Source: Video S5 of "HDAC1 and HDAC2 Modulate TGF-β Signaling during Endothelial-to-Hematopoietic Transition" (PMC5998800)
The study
The authors use mouse embryonic stem cells differentiated in culture, and mouse embryos, to ask what the histone deacetylases HDAC1 and HDAC2 do in the endothelial-to-hematopoietic transition, in which hemogenic endothelial cells become blood cells.

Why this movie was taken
It is one of a set of three: wild type (ethanol), double knockout (4-OHT), and double knockout plus SB43. The on-screen label identifies this one as double knockout with SB43. FLK1+ cells from day 3 embryoid bodies (Hdac1/2 lox/lox, CRE-ERT2) were plated in blood-promoting Li-Blast culture with 4-OHT, to delete both genes, and SB43 (SB431542, an inhibitor of the TGF-β family receptors ALK4, ALK5 and ALK7). Single panel, greyscale transmitted light, IncuCyte Zoom; no fluorescent marker is described. Imaging began about a day after plating; the printed clock starts at day 0, 0:00. The stated interval is 1 h, but the file's frame count suggests a shorter one. Scale bar 300 µm; field 1.32 x 1.11 mm. The red circles are added marks, not explained.

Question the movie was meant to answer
How do the shape, attachment and number of double-knockout cells behave over time with SB43 present?

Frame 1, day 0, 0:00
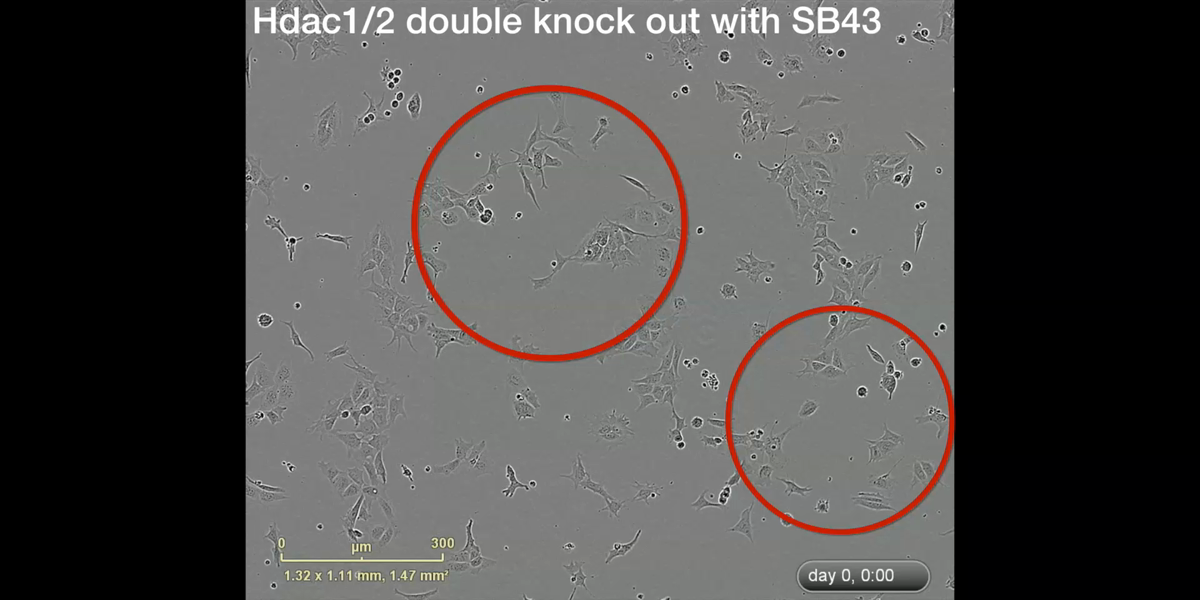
The culture begins with FLK1+ mesoderm, which in blood-promoting medium normally makes adherent endothelial-like cells. Some become hemogenic endothelium, then round up, loosen their contacts and release free blood progenitors: the endothelial-to-hematopoietic transition. HDAC1 and HDAC2 remove acetyl groups from histones, mostly within repressor complexes, and help cells switch gene programmes. Here CRE, activated by 4-OHT, should delete both genes, although residual protein could persist for a while. SB43 blocks ALK4/5/7, and so SMAD2/3 signalling, which in other endothelia promotes mesenchymal change. The movie tests whether double-knockout cells still attach, change shape, multiply or survive when that pathway is shut off.

About a day after plating, most cells are firmly attached and spread. Flat, polygonal cells adhere side by side in loose, endothelial-like islands, while others are spindle-shaped or star-shaped and extend thin processes toward neighbours, probably exploring or migrating. The islands remain separated by wide bare areas, including within both circles, so the cells have not built a continuous sheet. A minority are round and refractile, singly or in small clumps, some resting on islands. Without a marker they could be emerging blood cells, dividing cells, or dying or poorly attached ones; their later behaviour should help separate these.

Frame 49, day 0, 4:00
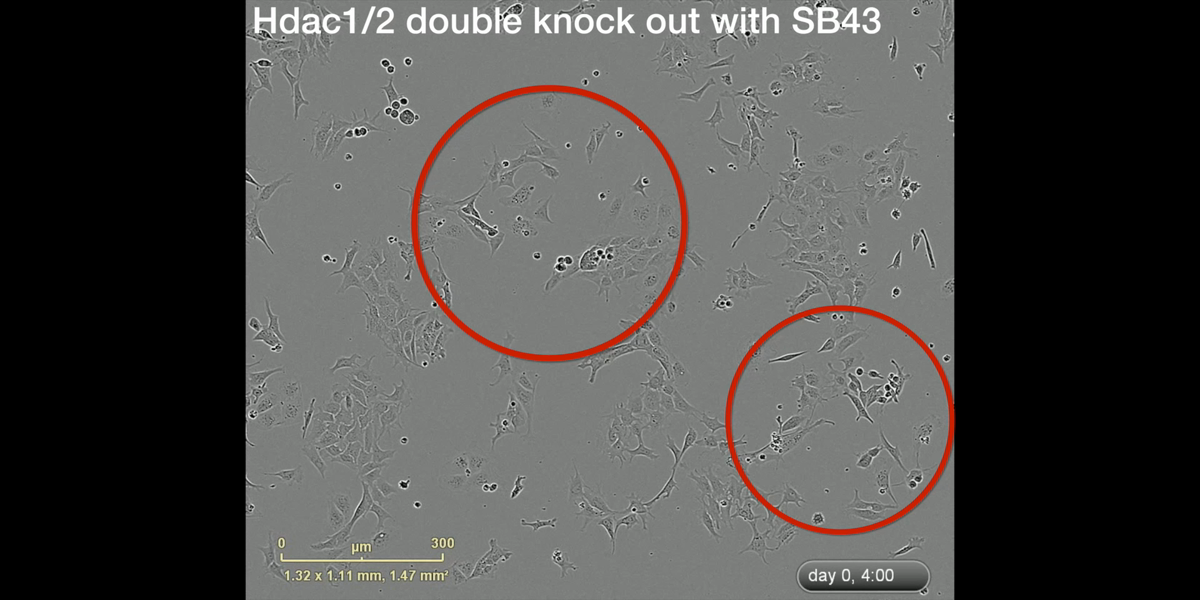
The adherent cells are alive and motile, repeatedly reshaping and rejoining their neighbours. The gapped column above the smaller circle spreads and becomes a more continuous patch by 4:00, while small groups below the larger circle link through long processes. This probably reflects actin-driven protrusion and junction formation, perhaps helped by some division. The blocked TGF-β pathway evidently isn't needed for this, but many cells remain spindle-shaped and the bare areas persist.

In the larger circle, a refractile pair beside the left island becomes a tight clump by 2:00 and a chain of four smaller, smooth cells by 3:00, which fits division, although hourly sampling cannot link mothers to daughters. At 4:00 that spot is empty and a matching quartet sits beside the central island, about 100 µm away across bare surface, so these weakly attached cells have probably crawled or drifted there together. In the smaller circle, a few refractile cells become a larger clump by 2:00–3:00, then lie among spindle cells at 4:00. Loose, multiplying round cells would fit emerging blood cells, but detachment or death remain possible. Residual HDAC protein could still be supporting these cells.

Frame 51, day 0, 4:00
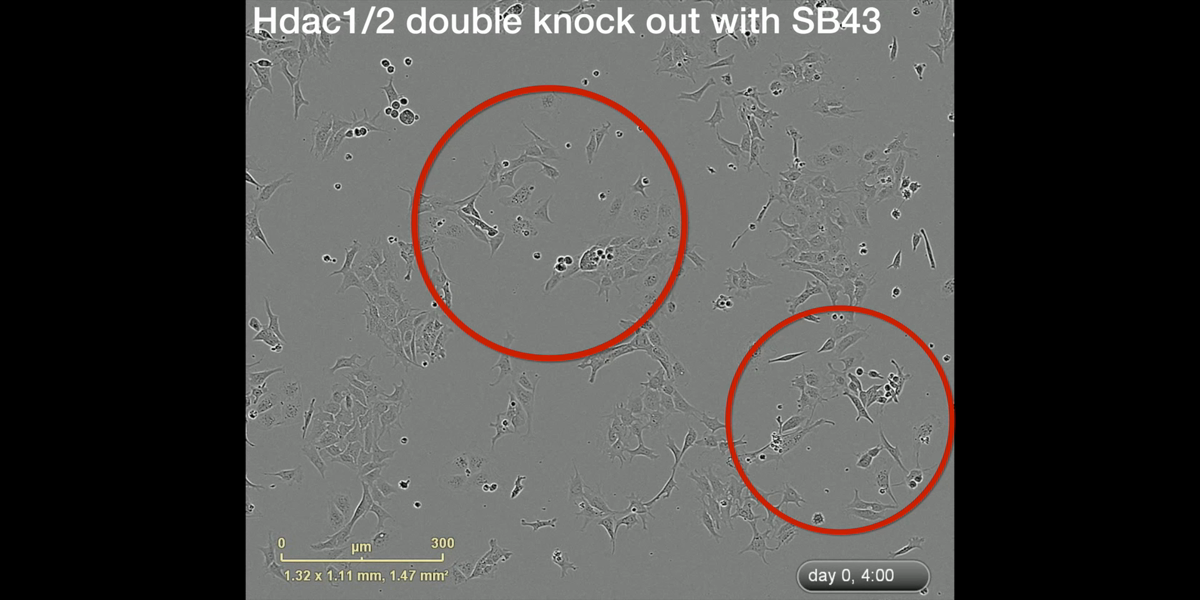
The cells show no change: the clock still reads 4:00 and every cell keeps the same outline, so this is the same exposure held on screen rather than a pause in cell motility. Such repeats could explain why the file has more frames than hourly imaging would give, and they say nothing about how the cells respond to HDAC loss or SB43.

The held view does add one distinction among the refractile bodies. In the smaller circle, a tight cluster on a long spread cell consists of irregular granules much smaller than whole cells, which probably are fragments of a dying cell, although debris collected on the surface could look the same. The smoother, cell-sized round bodies near the spindle cells remain candidates for blood progenitors, mitotic cells or poorly attached cells.

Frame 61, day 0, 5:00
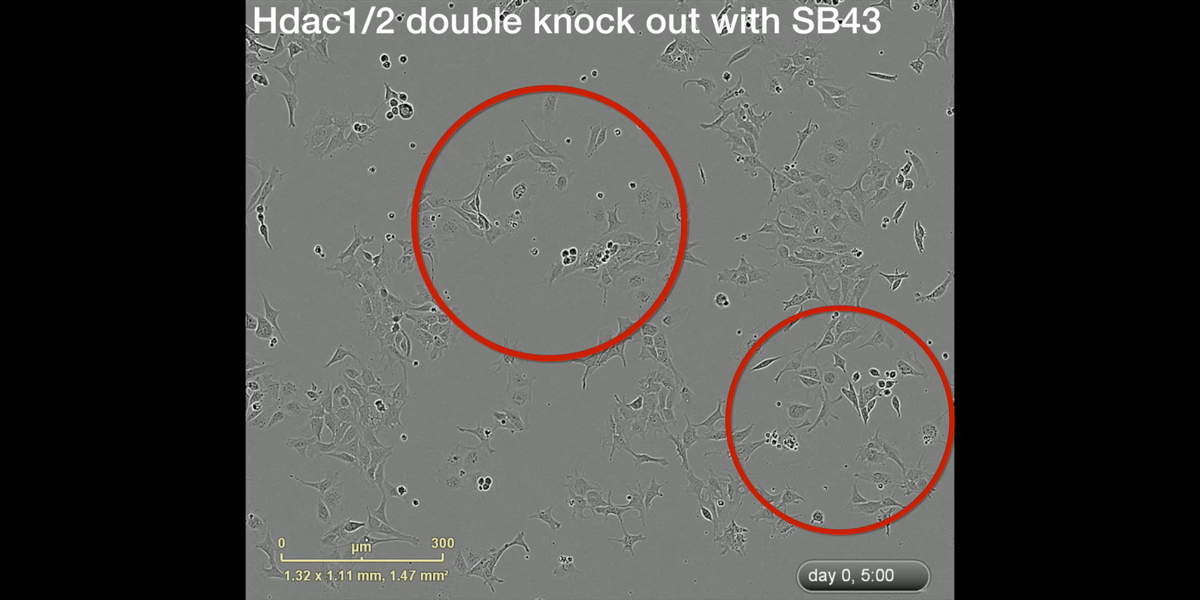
The adherent cells keep migrating and reshaping within the hour, while signs of possible cell death appear at some sites. Beside the island between the circles, a long, beaded, stretched cell is replaced by a shorter one nearer the island edge, which fits actomyosin pulling its tail in. In the smaller circle, a flat cell now lies where a compact spindle was, probably the same cell respreading.

Next to the granule cluster there, a second knobbly body appears where part of the long spread cell lay, which fits apoptotic blebbing, though hourly sampling cannot prove it. Between the circles, a ragged cell carrying small dark beads draws in its edges and becomes one ball; rounding for mitosis, a temporary loss of grip or early death could each look like this. In the larger circle, the big refractile mass on the island becomes small, scattered grains, which weakens the idea that it was emerging blood cells; debris shed over living cells is as likely. The quartet beside it stays smooth and together. Smooth round cells also persist among dark spindle cells in the smaller circle, and these remain the better blood candidates.

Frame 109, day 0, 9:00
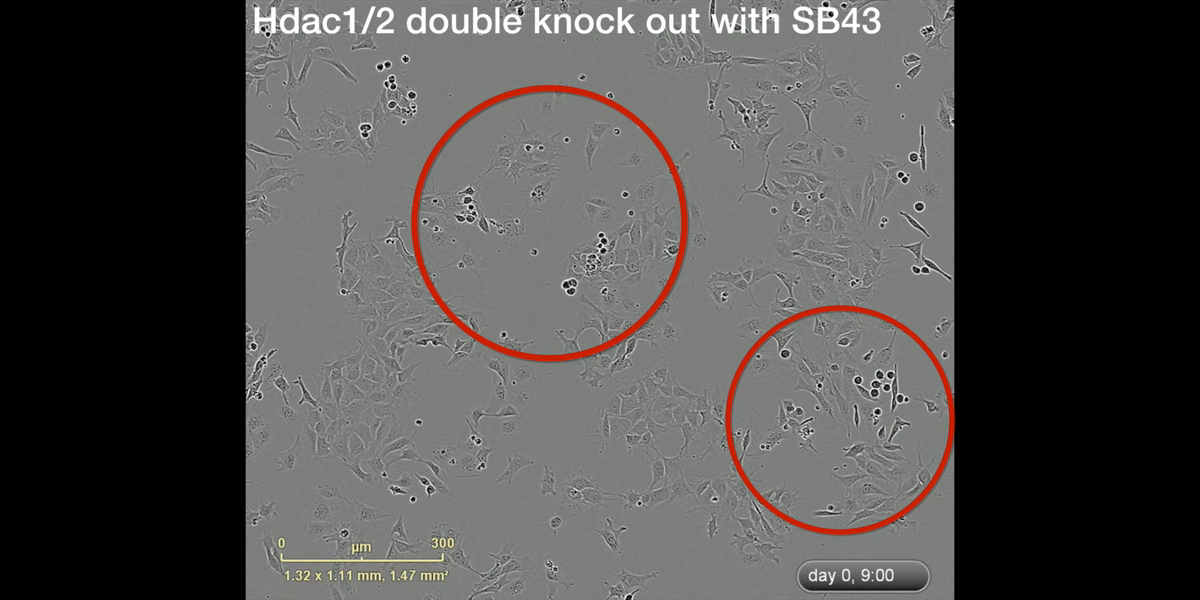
The culture is dividing between cells that tighten into sheets and cells that give up their spread shape. In the smaller circle, a mixed group of spindles and small refractile bodies gives way, mostly between 8:00 and 9:00, to a loose cluster of smooth, cell-sized round cells with a few spindles still among them. Rounding also appears beyond that circle's upper edge, where spindles had dominated. Cells probably disassemble focal adhesions as cortical tension rounds them up, which fits blood-cell emergence; mitosis or early death could look similar without a marker. In the larger circle, an elongated network at the left edge shortens through knobbly forms at 8:00 into round and teardrop-shaped cells by 9:00, so this is a second site of rounding, with some beads beside it that may be debris.

The ball between the circles flattens again: from 6:00 it sends out a thin sheet, and by 7:00–8:00 a single spread cell lies there, still carrying the same two dark beads. It had therefore rounded up only temporarily, neither dying nor visibly dividing. Adherent islands knit together, notably left of and below the larger circle, yet its centre remains sparse.

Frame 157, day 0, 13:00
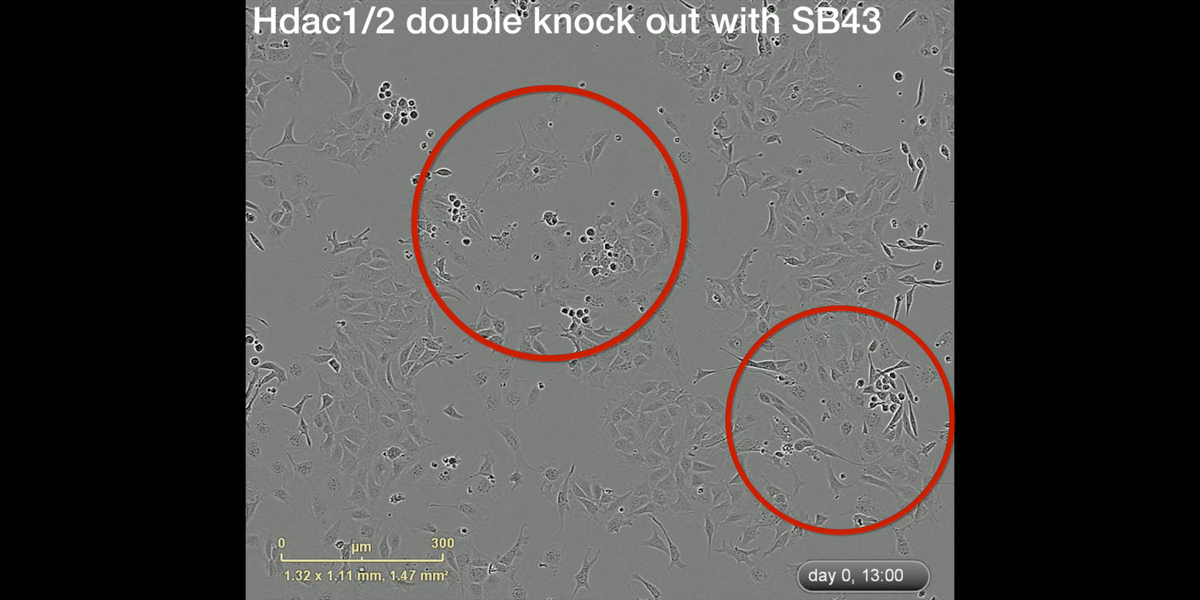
The round cells behave increasingly like a living, expanding, loosely attached population. In the smaller circle, about eight large round cells are replaced between 9:00 and 11:00 by a tighter cluster of more numerous, mostly smaller ones. It persists to 13:00, when refractile spindles crowd against it. Mitotic rounding usually lasts about an hour, so it cannot explain the whole group; division within the cluster probably adds to it, though migration could too. Smooth groups also persist in the larger circle. One stays at its left edge, while the small group that sat below the central island moves about 60 µm to the lower edge by 11:00 and stays together, as loosely held cells could.

Beyond the smaller circle's upper right, refractile cells shift hourly between round and spindle shapes, showing active cytoskeletons and weak, reversible adhesion. This fits cells in or after the endothelial-to-hematopoietic transition, but without a marker their blood identity is unproven.

Flat cells continue to fill gaps below the larger circle, so adherent and round populations coexist. Granular debris in the smaller circle suggests some continuing death.

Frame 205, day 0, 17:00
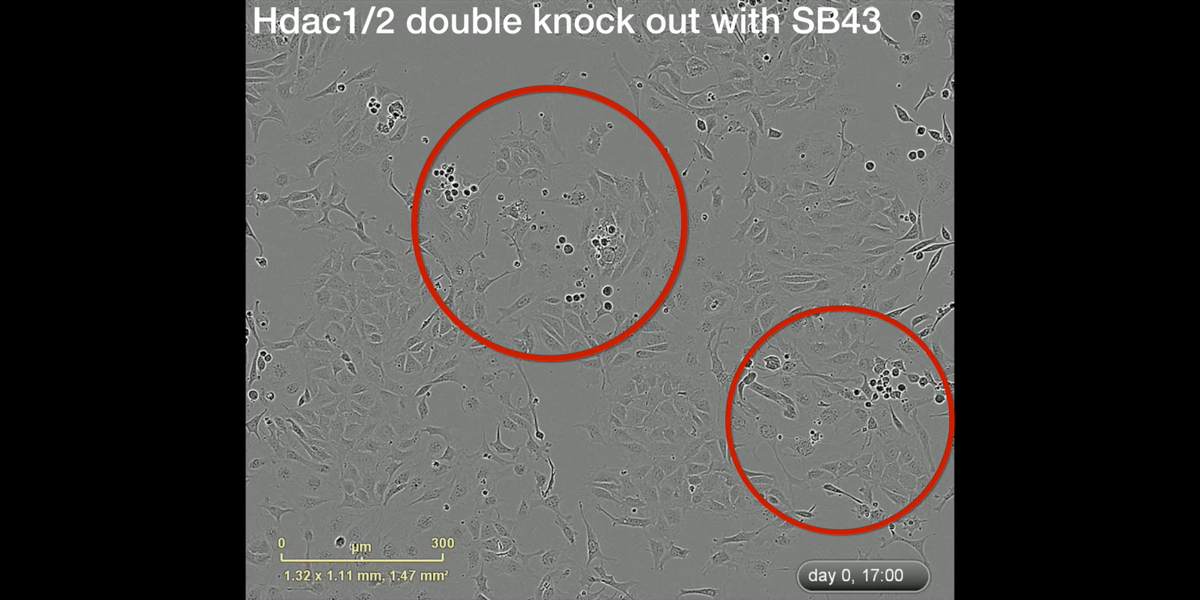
The loosely attached cells are now gathering, separating and rounding up while the adherent layer beneath them grows. At the left edge of the larger circle, two small groups of round cells join between 15:00 and 17:00 into one cluster of roughly a dozen, while the group at its lower edge strings out into a row by 15:00 and then separates. Such mobility points to weak adhesion, whether by crawling or drift. In the smaller circle, the long spindles beside the cluster mostly give way to round cells, and the group broadens, consistent with continuing blood-cell emergence, though still unproven without a marker.

A knobbly ball in the larger circle's centre is replaced at 14:00 by two short cells side by side, which flatten by 15:00, so it probably divided; their granules may be engulfed debris. Above and left of this circle, a group of about ten round and pear-shaped cells becomes, by 16:00–17:00, a few small round cells beside two swollen, lobed bodies. Cells packed tightly together, cells engulfed by a neighbour, or dying cells could all look like this. Flat cells pack more closely along the circle's lower edge.

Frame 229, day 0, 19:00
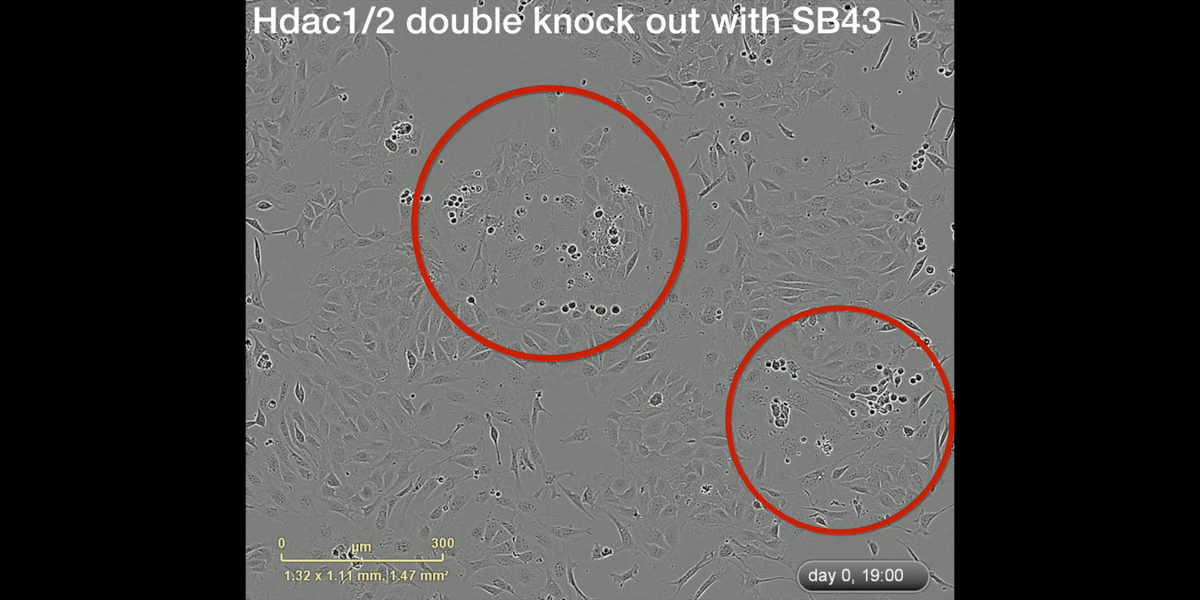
Rounding now spreads to a second site in the smaller circle, and quickly. On its left side, thick elongated cells lying together at 17:00 shorten by 18:00 into two swollen bodies with rounded compartments, then become a tight clump of several round cells at 19:00. Contracting cortical actomyosin and released adhesions probably drive this, with division perhaps adding cells. It fits blood-cell emergence, but a temporary compaction of living cells or a shared death response would look the same without a marker.

The lobed ball just above separates into a short row and then a small group of round bodies. Lobed forms like this may therefore be packed cells rather than always dying ones.

The original cluster opens out by 19:00, with long spindles beside it, consistent with weak mutual adhesion. In the larger circle, the left cluster loosens, round bodies scatter along the central island, and the lower group lines up again. The flat layer beneath stays attached.

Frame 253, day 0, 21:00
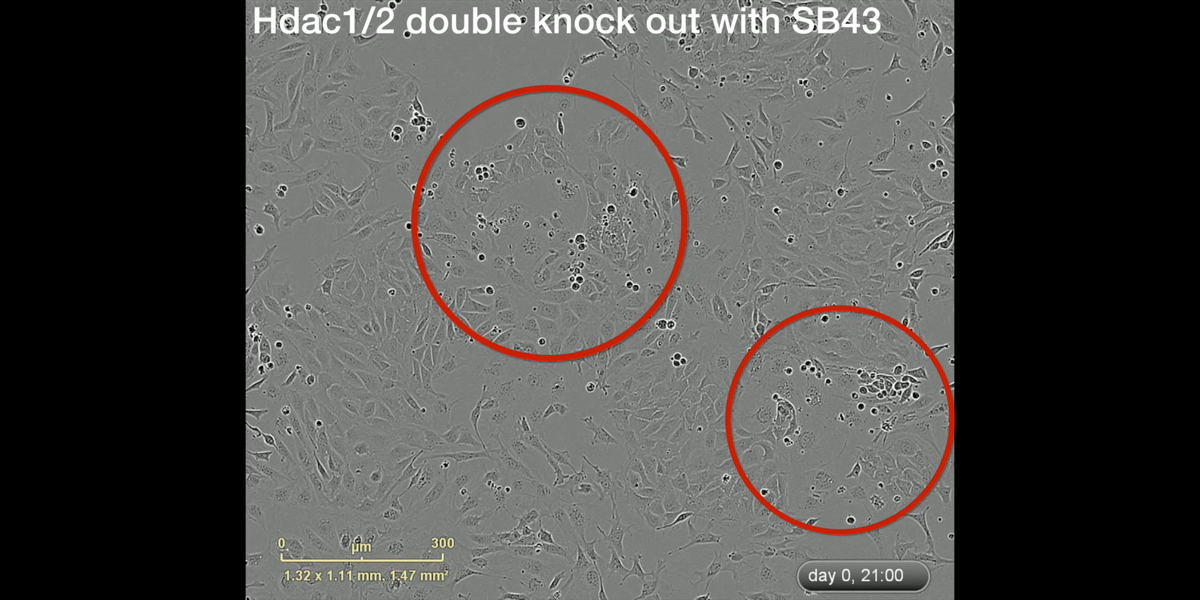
The round cells keep changing partners, and some rounding proves reversible. In the smaller circle, the main cluster, open at 19:00, draws into a compact group of about twenty mostly round cells by 20:00. At 21:00 it is still together, but many members look flatter and angular. The cells therefore probably make weak, renewable contacts rather than simply detaching, as newly emerged blood cells might, though their identity remains unproven.

The clump on the left does not last: it condenses into a swollen, granular body at 20:00, then a flatter, elongated form with a few round cells at its ends. Respreading, engulfment or death could explain this, so the rounding there was not a simple release of free cells.

Between the circles, a pair and a group of four round cells appear within an hour on the flat layer, too fast for successive divisions from one cell, so they probably drifted or crawled in, perhaps from the lower row in the larger circle, which disperses over the same hour. The flat layer stays attached.

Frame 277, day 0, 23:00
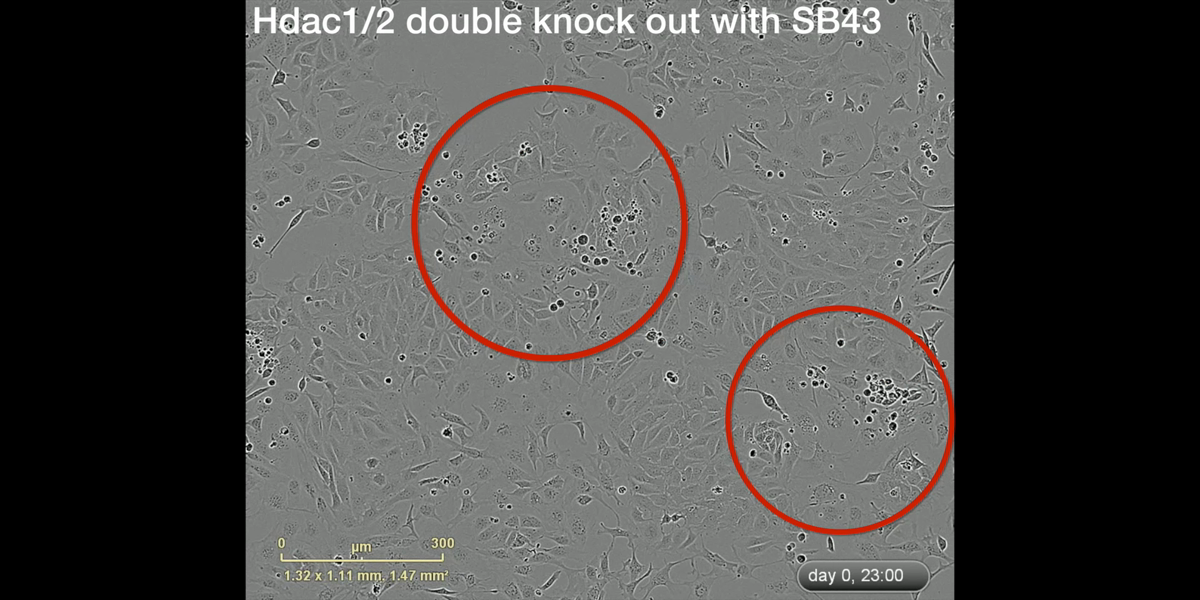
The round cells keep rounding, packing and changing their attachment, while some apparent clumps prove to hold living, motile cells. In the smaller circle, the angular members of the main cluster round up by 22:00, then draw into a tighter group by 23:00, with a few elongated cells at its edge. Cortical tension and renewed weak contacts probably drive this, and it fits early blood cells, though still without proof.

On the left, the granular body is replaced at 22:00 by a fan-shaped mass and a short, spiky cell beside it; at 23:00 a spindle with a long process lies nearby, probably that cell crawling. Respreading therefore now looks likelier than death for at least part of it. Above and left of the larger circle, the lobed bodies have given way to about ten round cells, so packed cells explain them better than death.

Flat cells replace dark spindles above the smaller circle. Fine granules appear on the layer between the circles' right-hand sides, and at the left margin of the culture dark, elongated and round cells give way at 22:00 to a scatter of beads much smaller than cells. Both suggest that some cells still die.

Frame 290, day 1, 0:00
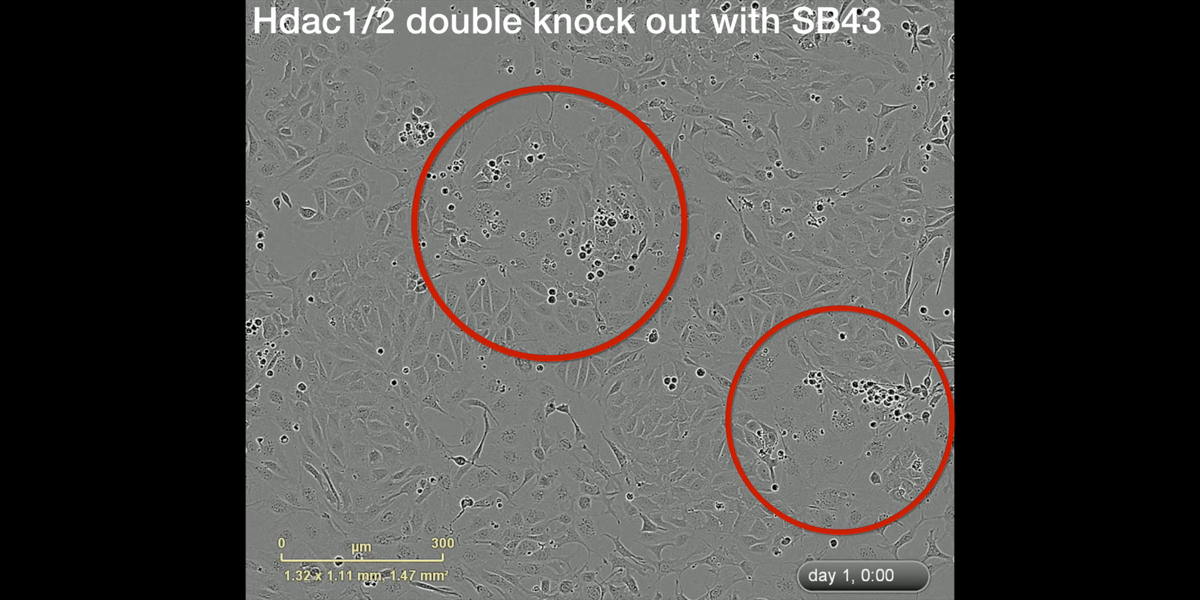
A day into imaging, the round cells stay loosely joined while the spindles around them extend and retract quickly. In the smaller circle, the compact main cluster is drawn out within the hour into a looser, uneven band, while a few round cells still lie separately below it in a new arrangement. The elongated cells at its right end now sit among round ones. This again fits weak, renewable contacts, as early blood cells might make, but individual cells cannot be followed and blood identity is unproven.

The spindle on the left disappears; it may have joined the nearby mass, which now sends a long process downward. Between the circles, a spiky, contracted cell gives way to a long spindle, while irregular refractile bodies appear on the layer nearby, possibly fragments of dying cells. The flat sheet stays attached and viable-looking, so knockout with SB43 has caused no general detachment, although residual HDAC protein may have contributed to this earlier.

